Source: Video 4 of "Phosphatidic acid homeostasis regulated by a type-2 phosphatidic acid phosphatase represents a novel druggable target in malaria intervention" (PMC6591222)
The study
The authors examine PfPAP2, a parasite type-2 phosphatidic acid phosphatase. Enzymes of this type convert phosphatidic acid to diacylglycerol. They use propranolol, a generic inhibitor of such enzymes, and test its effects on blood-stage parasites.

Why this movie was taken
It is one of two movies of propranolol-treated schizonts (mature, multinucleate parasites inside human red blood cells), each listed after a movie of untreated schizonts. Purified 3D7 schizonts were placed in coverslip-bottom dishes and filmed live on a confocal microscope with a temperature-controlled stage and a 100x, 1.4 NA lens. The frames are a single greyscale panel that looks like the DIC transmitted-light channel, with no visible fluorescence, clock or scale bar. Related figure panels used 125 µM propranolol, and some experiments added fluorescent phalloidin to report host membrane permeabilization; whether either applies to this file is not stated. Frame interval and pixel size are not given.

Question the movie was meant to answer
What happens over time to the treated schizont and its host red cell, including whether, when and how merozoites leave?

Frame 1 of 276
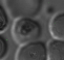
A single mature schizont sits inside its human red cell, with both still intact. Its daughter merozoites probably account for the lumpy texture packed around a dark, compact mass, which is hemozoin, the crystalline heme left from hemoglobin digestion. The parasite lies off-centre, and smooth host cytoplasm fills the rest of the cell. The host outline is continuous, and no free merozoites are seen beside it. The parasitophorous vacuole membrane, which encloses the parasite, cannot be resolved here.

From other work, egress begins when cGMP-dependent kinase PKG and calcium signals release the protease SUB1 into the vacuole. The vacuole membrane breaks first and the red cell membrane abruptly becomes porous; SERA6 is then needed to cut the host's spectrin skeleton, so that the red cell membrane ruptures and merozoites scatter (PMC8167364). Phosphatidic acid in the parasite's plasma membrane is sensed by a protein on the micronemes, APH, and promotes their secretion (PMC6084407). Propranolol, by blocking its conversion to diacylglycerol, could let it accumulate and mistime egress, although the drug also has direct membrane effects.

The test is whether this schizont opens, and whether its merozoites disperse or stay trapped. A few isolated specks hint at an overlaid fluorescence channel; if that is phalloidin, the absence of a ring at the host membrane suggests that it has not yet become permeable.

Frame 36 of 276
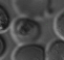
The schizont has not begun a visible egress: it stays closed inside an intact host cell, with no free merozoites. The parasite remains off-centre, and smooth host cytoplasm still fills the other side, so neither swelling of the vacuole nor collapse of the host is apparent. In other work on untreated schizonts, the vacuole often rounds and swells in the minutes before rupture. If propranolol is present at an effective dose, it has not grossly lysed this host membrane so far, but a quiet interval cannot separate a block from a parasite that is not yet ready.

The hemozoin mass looks softer and less sharply bounded, probably from slight rotation or defocus rather than dispersal, since the crystals stay clustered. The neighbouring red cells shift and reshape slightly without lysing.

The faint specks change place from frame to frame, so they look like detector noise or drifting particles rather than label bound to a cell. No host ring has formed, though this argues against permeabilization only if phalloidin was added.

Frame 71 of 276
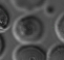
The infected red cell rounds up gradually without opening. Its flattened, slightly angular outline becomes nearly circular without a clear gain in width, and the dark parasite mass now lies closer to the middle, with less smooth host cytoplasm to one side. The rim stays continuous and no merozoites emerge, so this is a shape change within a closed cell.

In other work, rounding of the vacuole and then of the host cell comes in the last minutes before egress (PMC3564835, PMC11731718), so this could be an early preparatory step. Propranolol could also contribute: it is a cationic amphiphile that inserts into the inner membrane leaflet and reshapes red cells directly. Simple release from crowding is a third possibility, since the adjacent cells have drawn back and at least one has also rounded.

The merozoite texture looks smoother, but faint concentric fringes suggest a focus change or rotation, so it does not show vacuole breakdown. The specks remain scattered, with no host-membrane ring.

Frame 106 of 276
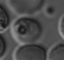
The schizont stays closed, but its contents shift inside the host cell. The hemozoin, near the middle at first, moves toward one edge, mostly in the second half of the interval. It also sharpens from a diffuse dark patch into a compact dark ring with a bright centre, leaving smoother host cytoplasm on the other side.

The whole infected cell probably rolled or tilted, bringing the crystal cluster into a different focal position; the ring-like centre may be an optical effect of that. True parasite condensation, or a loosened vacuole letting the parasite move, is possible, but no separate merozoites or broken vacuole boundary can be seen.

The host is no longer as circular, becoming slightly oval and skewed without clearly enlarging. This weakens my earlier suggestion that rounding was a preparatory step for egress, and favours reversible reshaping or reorientation among neighbours. The rim remains continuous, no merozoites are outside, and the specks still form no host-membrane ring.

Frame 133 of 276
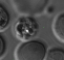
The schizont abruptly begins egress: its vacuole probably breaks open inside the host cell, and the host then becomes leaky or ruptures, while the merozoites remain clustered. Little changes until about frame 131. In frame 132 lumpy merozoite texture fills what was smooth host cytoplasm, and the cell becomes rounder and smaller, yet its rim is still as strong as before. In frame 133 the rim's contrast falls to less than half as the merozoites become sharp.

This order suggests that merozoites spread through a still-closed host before hemoglobin escaped and made them stand out. In other work, a sudden loss of contrast with merozoites becoming visible and mobile marks vacuole rupture (PMC5500368), although rapid swelling of the vacuole to fill the cell could also explain frame 132. A focus jump alone is unlikely, since the neighbouring red cells keep their appearance.

The dark mass, probably hemozoin, stays on the side facing the infected neighbour; the bright central spot is more likely shading on a curved merozoite. None has clearly separated, so this could be a moment before dispersal or the start of trapping by residual membrane. Such a sudden step favours proteolytic egress, but propranolol-induced lysis could look similar. No phalloidin-like ring appears, which is uninformative if no phalloidin was added.

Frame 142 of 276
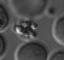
The merozoites have separated into individual cells but are not dispersing. The tight ball opens into distinct rounded lobes almost at once. After that, the lobes mainly jostle and turn around a dark centre, probably hemozoin with the residual body. One merozoite sits apart on the side away from the nearby infected cell, yet none swims or drifts clear.

A faint rim still curves around part of the cluster, so collapsed host membrane, or less likely vacuole membrane, may be holding it. In untreated schizonts in other work, the rupturing host membrane curls inside out very fast and flings the merozoites away (PMC5500368). Their retention here would fit a host cell permeabilized without its membrane and skeleton being fully dismantled. Residual adhesion is an alternative, and the unknown frame interval limits any claim of delay.

The bright patches on several merozoite edges are probably shading on curved surfaces. A few fluorescent specks lie over the cluster, but too few to show phalloidin entry.

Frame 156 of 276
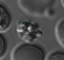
The merozoites stay bound in a loose cluster and keep rearranging, while label begins to collect on the opened cell. The lobes change places and tilt throughout. The outlying merozoite first stays against the cluster, then pushes outward as an oval body and slides along the edge, but it does not break away. This could be merozoite motility, or passive jostling at a gap in a residual membrane; the faint rim persists on the opposite side.

From about the middle of the interval, the fluorescent specks increase and concentrate over the cluster, while the intact neighbours stay almost clear. That weakens my reading of the specks as only noise. If phalloidin was added, it is probably reaching the short actin filaments of the host skeleton through a permeable membrane. The signal is patchy, with no continuous ring, so the skeleton could be fragmented or crumpled, or binding may have only just begun. The label appears well after the abrupt opening, so its delay does not date permeabilization.

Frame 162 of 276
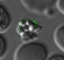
The opened host cell gathers label along its edge, and this fits phalloidin, if added, binding the short actin filaments of a host skeleton that still partly encloses the merozoites. Specks first scattered over the cluster become broken arcs around its periphery from about frame 159. By the end, one thick streak has formed on the side away from the adjoining red cell, next to the outlying merozoite. The merozoite interiors stay mostly clear, which argues against general uptake by dying parasites. A vacuole membrane has no such skeleton, so host membrane becomes the better candidate for the retaining rim.

The rim beside the adjoining red cell is almost unlabelled, so the skeleton there may be lost or out of the focal plane; the thick streak may be a fold.

The outlying merozoite bulges out, rounds up, then leans back against the cluster without detaching, as if tethered or adherent. The others shift in place, and none escapes.

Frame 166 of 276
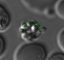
The merozoites remain held in a rounded envelope while one of them pushes outside it. The outlying merozoite sits beyond the labelled rim by frame 163, then moves farther out through frames 165 and 166, drawing a pale neck behind it. Label reaches along the base of that neck in the last frame. This suggests it is emerging through a gap in the residual host membrane, or is tethered by a strand of it. Active motility, recoil of the membrane and passive drift could each drive it, and a membrane bleb would look similar.

If the label is phalloidin, the host skeleton now traces a longer, beaded arc over the side away from the adjoining red cell. The earlier thick streak has thinned into this arc, which supports a fold that is opening out. The cluster becomes smoother and more circular as this happens, so the envelope is probably under some tension rather than simply collapsed. The merozoites inside shift only slightly, and none has broken free.

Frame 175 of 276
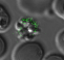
The merozoites go on pushing against the residual host envelope, and they now distort it at more than one place without escaping. The outlying merozoite shortens its pale neck and settles back against the cluster by frame 169, stretches outward again around frames 171–172, then is drawn close by frame 175. This repeated return favours a tether or adhesion over steady passage through a gap. A second bulge appears on the side facing the large neighbouring red cell in frames 172–173. By frame 175 a rounded body sits outside the label, toward the infected neighbour; it could be another merozoite or a membrane bleb.

If the label is phalloidin, more of the host skeleton is now bound: its beads run down the flank toward the infected neighbour from frame 167, as well as along the earlier arc. The side against the adjoining red cell stays nearly clear. The intact neighbours also remain unlabelled, which supports selective permeability of this host. The outline turns from circular to lobed, so my suggestion of a tensed envelope no longer holds; a slack, partly broken skeleton fits better.

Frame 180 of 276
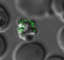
The merozoites keep shifting against the residual host envelope, which folds around them and draws closer without releasing any. The body outside the label toward the infected neighbour becomes partly outlined on its inner side by a curved band at frame 176, then compacts into a bright lobe held against that flank. This fits a merozoite, or a membrane bleb, sitting outside a fold of host skeleton. On the opposite flank a lobe at the outlying merozoite's earlier position, probably the same cell, bulges past the label at frame 177 and is pulled back by frame 180, repeating the push-and-return pattern that suggests tethering. In other work, egress does not need the merozoite's motor (PMC6030552), so these movements may be passive.

If the label is phalloidin, the skeleton now resembles an arch: beaded bands run down both flanks, while the side against the adjoining red cell stays almost clear. One band cuts inward among the merozoites rather than following the edge, which suggests infolding, although a tilt could produce the same view. The whole cluster narrows, perhaps as slack membrane collapses onto it. An open side without escape would point to adhesion as well as enclosure, unless unlabelled membrane closes it.

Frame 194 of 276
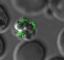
The merozoites stay trapped and reshape the residual host envelope from inside, so the cluster widens again into a rounder form by frames 192–194. The narrowing I attributed to slack membrane collapsing was therefore not progressive; shifting merozoites or a tilt explain it better. A corner pushes out on the flank away from the infected neighbour around frames 189–193 and is pulled back by frame 194, another push without release.

If the label is phalloidin, the host skeleton now wraps more of the cluster, and total label rises by about half. Its arch stays continuous, and a broad patch gathers on the flank facing the infected neighbour. Label also appears among the merozoites, as a small ring about a merozoite wide in frame 181, again as a ring in frame 186, and as central spots around frames 187–190. The rings fit skeleton-bearing membrane folded around a merozoite or pinched into a vesicle; in other work the residual host membrane vesiculates extensively at egress (PMC5500368). They do not persist in one place, so steady uptake by merozoites is less likely.

The side against the adjoining red cell carries the least label, yet a faint outline curves around it. This could be membrane stripped of skeleton, closing the apparent gap, or merely an optical fringe. The adjoining red cell shows no sign of invasion.

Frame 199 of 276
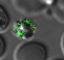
The merozoites remain trapped, and the residual host envelope yields to their movement without opening. The cluster stretches into an angular shape, with a blunt corner pushed out on the flank away from the infected neighbour by frame 197 and largely kept through frame 199. If the label is phalloidin, host skeleton covers this corner: separate patches there join into a nearly continuous, straighter band by frames 198–199, as expected if a slack sheet is drawn taut over a merozoite, though rotation into focus could look similar. Label on the opposite flank flickers, apart from a patch that persists nearer the adjoining red cell.

A dark lobe, probably one or two merozoites, presses toward the adjoining red cell beyond the labelled arch. The faint outline stays around it in every frame, which modestly favours skeleton-poor membrane closing that side, although an optical fringe would also follow the lobe. The adjoining red cell becomes slightly more oval but shows no invasion.

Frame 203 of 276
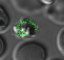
The trapped merozoites appear to turn as a loose group inside the residual host envelope, carrying part of it with them, and none gets free. The dark lobe that pressed toward the adjoining red cell slides toward the opposite flank. The labelled patch shifts onto the side it left, and a bright lobe outside the label facing the infected neighbour moves the same way around the edge. The far arch stays nearly in place, so this is uneven sliding or rolling rather than rigid rotation; merozoite motility or passive tumbling could drive it.

If the label is phalloidin, host skeleton now covers part of the side facing the adjoining red cell, so my view of that side as consistently skeleton-poor was probably partly a matter of orientation. A gap persists around the dark lobe. Label also spreads over the half nearer the infected neighbour, briefly as a small loop in frame 202. This fits a crumpled sheet seen partly face-on or folded around a merozoite, although uptake by a damaged merozoite is not excluded.

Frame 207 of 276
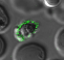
The residual host envelope unfolds around the trapped merozoites and now reads more clearly as a sheet wrapped around them. If the label is phalloidin, the loop of host skeleton peaks in frame 204 as a broad, many-sided patch, then opens and moves to the edge by frames 206–207. The merozoites behind it are left as nearly unlabelled lobes. This weakens the damaged-merozoite alternative I kept open, because label taken up inside a cell should have stayed with that cell; a fold turning from face-on to edge-on fits better.

The dark lobe draws back from the adjoining red cell and settles under the far arch. Meanwhile, the labelled flank facing the infected neighbour lengthens and swings outward, ending in a bright lobe in frame 207 beside a notch with little label. That could be a loosened flap of envelope carrying a merozoite, though tilt of the cluster could also expose it. Even with this apparent gap, no merozoite leaves, so adhesion or unlabelled membrane probably still helps hold them.

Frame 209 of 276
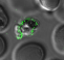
The loosened flap of host envelope on the flank facing the infected neighbour appears to curl around a small body at its tip, while the remaining merozoites shift behind it. In frame 208 this flank is still a smooth curved band, with label concentrated along its inner side. By frame 209 the end juts toward the adjoining red cell and, if the label is phalloidin, host skeleton outlines a small pocket there. That supports my suggestion that the flap carries a merozoite, although an empty, rolled edge or membrane bleb would look much the same.

Next to it, a nearly unlabelled lobe becomes distinct on the side facing the adjoining red cell, framed by the flap and a labelled patch on the opposite flank. It is probably a merozoite turning within the widest skeleton-poor stretch, yet it does not leave. The far arch, almost continuous in frame 208, becomes dimmer and broken in frame 209; one frame cannot separate tearing from tilt out of focus.

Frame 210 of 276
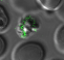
The residual host envelope appears to be losing its hold on the merozoites: label on the opened cell drops by about a third in this single frame, after a smaller fall in the frame before, while the merozoites themselves stay sharp. If it is phalloidin, host skeleton along the far arch has dimmed and shifted inward, with a dark lobe, probably merozoites, extending past it. On the flank facing the infected neighbour, pale lobes also lie outside the labelled band. Torn or slipping skeleton would expose merozoites on both sides like this, although a sheet tilting out of the focal plane is not excluded.

The loosened flap draws back beneath the cluster and its small pocket is no longer distinct. This weakens my reading that the flap enclosed a merozoite, and a curled edge or fold now looks at least as likely. A faint, nearly straight border runs from the tip to the opposite flank. It could be skeleton-poor membrane still drawn across the merozoites, or an optical fringe. The lobes rearrange abruptly, whether by merozoite movement or passive rolling, yet none detaches.

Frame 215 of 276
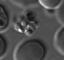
The residual host envelope finally gives way and the merozoites spread, roughly 80 frames after the host first became leaky. In frame 211 the cluster is still together, but its label has shrunk to separate patches with merozoites lying outside them. Lobes push out on the far side in frame 212, and by frame 213 separate bodies lie well beyond the old outline, some out of focus. The fall in label that was already under way continues, and the last patches vanish between frames 212 and 213. If it is phalloidin, the host skeleton has probably torn away, fragmented or curled out of the focal plane. Bleaching would not remove the last patches in one frame, and faint specks remaining suggest the channel is still recording.

The merozoites stay unlabelled, which supports a label bound to the envelope rather than taken up by them. Their rapid spread makes enclosure the main restraint, weakening my emphasis on adhesion, although several still cling around a round, dark body, probably the residual body with hemozoin. Permeabilization and dispersal are therefore well separated here, as expected if skeleton breakdown lagged. In other work, schizonts lacking SERA5 also hold merozoites in partly ruptured membranes before releasing them (PMC5500368). Whether propranolol caused the lag here needs the untreated comparison. No invasion is visible.

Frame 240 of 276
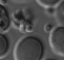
The schizont now sheds merozoites a few at a time while most of the rest stay clumped, so the opened envelope did not bring full dispersal. One merozoite is clear of the cluster by frame 219 and moves away while going in and out of focus. It meets the edge of a red cell around frame 234, backs off, and lies beside the same cell again at frame 240, after that cell has itself shifted toward it. Its wandering, doubling path fits passive diffusion better than directed motility. A second small body, probably a merozoite, appears at the clump's far edge around frame 223 and shifts round toward the infected neighbour. It settles back against the clump and only then moves clear of it, around frame 236.

The others remain around an irregular dark mass, probably hemozoin with the residual body, although no envelope visibly encloses them. I dismissed adhesion too quickly: enclosure held them first, but stickiness or membrane remnants probably hold them now. Poorly viable merozoites are another possibility.

The few specks near a blurred shadow beside the clump in frame 240 could be out-of-focus skeleton, but are too sparse to tell. No red cell shows the deformation or entry expected of invasion.

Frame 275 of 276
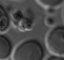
The schizont ends in incomplete dispersal: most merozoites stay clumped around the dark mass, probably hemozoin with the residual body. The clump's lobes keep rearranging without loosening it, so the retention I ascribed to adhesion or membrane remnants persists. In other work, clumped merozoites of a phospholipase (LCAT) mutant could be freed by shaking (PMC10325081), so a modest restraint may suffice.

The free merozoite leaves the red cell it lay beside, lingers at the edge of another by frame 252, passes close to the clump around frames 256–258, and returns to the first cell's edge by frame 266. These reversals and focus changes fit passive diffusion with brief contacts, though weak motility is possible. A second small body drifts back beside the clump. The blurred dark body against the other red cell was present from the start of the movie, long before this schizont opened, so it is not one of its released merozoites. No merozoite visibly enters a red cell. A dark ring seen in the first red cell comes into view as that cell shifts, away from the contact site, so it is not evidence of new invasion.

The blurred shadow beside the clump persists without lasting label, which weakens my skeleton suggestion; out-of-focus merozoites are likelier. Overall, this schizont opened, retained its merozoites, then released only some. Whether propranolol caused this through PfPAP2 or membrane effects remains open.

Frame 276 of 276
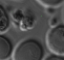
The system ends with the merozoites only partly dispersed, and this last frame adds small movements rather than a new stage. The free merozoite shifts a short way along the adjoining red cell and looks narrower, with its edge now meeting that cell's rim. This probably reflects tumbling during a brief contact, though one frame cannot exclude weak motility or the start of attachment. The red cell's outline shows no indentation or wrapping, so invasion is not seen. The blurred body at the edge of the other red cell, which predates egress, stays put.

In the clump, the pale lobes shift slightly together while the dark mass hardly moves. That fits merozoites still joined by adhesion or membrane remnants but loose enough to slide. No label has returned to the clump, only isolated specks, so if it is phalloidin, no substantial host skeleton is detectable around these merozoites in this focal plane.

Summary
A *Plasmodium* schizont must release its merozoites through two membranes, the parasitophorous vacuole and the host red cell, and the host's spectrin-actin skeleton must also give way. This schizont stayed closed from frame 1 to about frame 131, while its host cell reshaped without lysing. In frame 132 merozoite texture filled the smooth host cytoplasm while the shrunken host rim was still strong, probably as the vacuole broke. In frame 133 the rim faded, probably as hemoglobin escaped, and by frame 142 separate merozoites were visible. They stayed together within a residual envelope. From about frame 150, label gathered on this cell alone, forming arcs by frame 159 and reaching a plateau around much of the cluster at frames 200–208. If it is phalloidin, it marks residual host skeleton, against which merozoites bulged and returned. From frame 209 the label fell stepwise, merozoites came to lie outside it, and by frame 213 they had spread and it was almost gone. At least one merozoite was free by frame 219, but most remained clumped around the probable residual body through frame 276. No invasion was seen.

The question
The movie answers this partly. The schizont does exit, but in separate steps: the vacuole probably opens and the host becomes leaky at frames 132–134, merozoites remain held for nearly 80 frames, and the envelope fails over frames 209–213. Dispersal is incomplete, as frames 240–276 show. Frames 142, 180 and 207 show the retention most clearly. In other work, the rupturing host membrane normally flings merozoites away quickly, and slow release from residual membranes occurs when SERA5 is missing (PMC5500368). So this looks abnormal, but without a frame interval the delay cannot be measured. The untreated schizont available for comparison stays closed and unlabelled through all 569 frames, so it gives no reference release. One cell cannot show that propranolol caused this, or that PfPAP2 was involved. The drug dose and the label's identity also remain unresolved.

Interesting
First, label rose above background some 17 frames after the apparent hemoglobin loss and took about 50 more to level off. In other work, phalloidin labelling coincides with vacuole rupture (PMC5500368), and phalloidin is far smaller than hemoglobin, so, if present, it should have entered readily. Skeletal proteolysis may gradually expose actin, or binding may simply be slow. Confidence is low. Timed imaging with a small dye, a hemoglobin signal and phalloidin, with or without protease inhibition, would test this.

Second, merozoites repeatedly bulged from the envelope and returned (frames 163–180). They may be motile but tethered, or passively moved by a slack membrane; egress itself does not need the parasite's motor (PMC6030552). The movement is clear, its cause is not. Cytochalasin D, a membrane dye and three-dimensional imaging could separate these.

Third, merozoites stayed clumped after the labelled envelope vanished, suggesting a second restraint: adhesion, vacuole remnants or incomplete separation from the residual body. I am fairly confident of the clumping, but not its cause. Clumped merozoites lacking the phospholipase LCAT could be freed by shaking (PMC10325081). Gentle shear, a vacuole-membrane reporter and electron microscopy, alongside untreated and PfPAP2-depleted schizonts, would help.

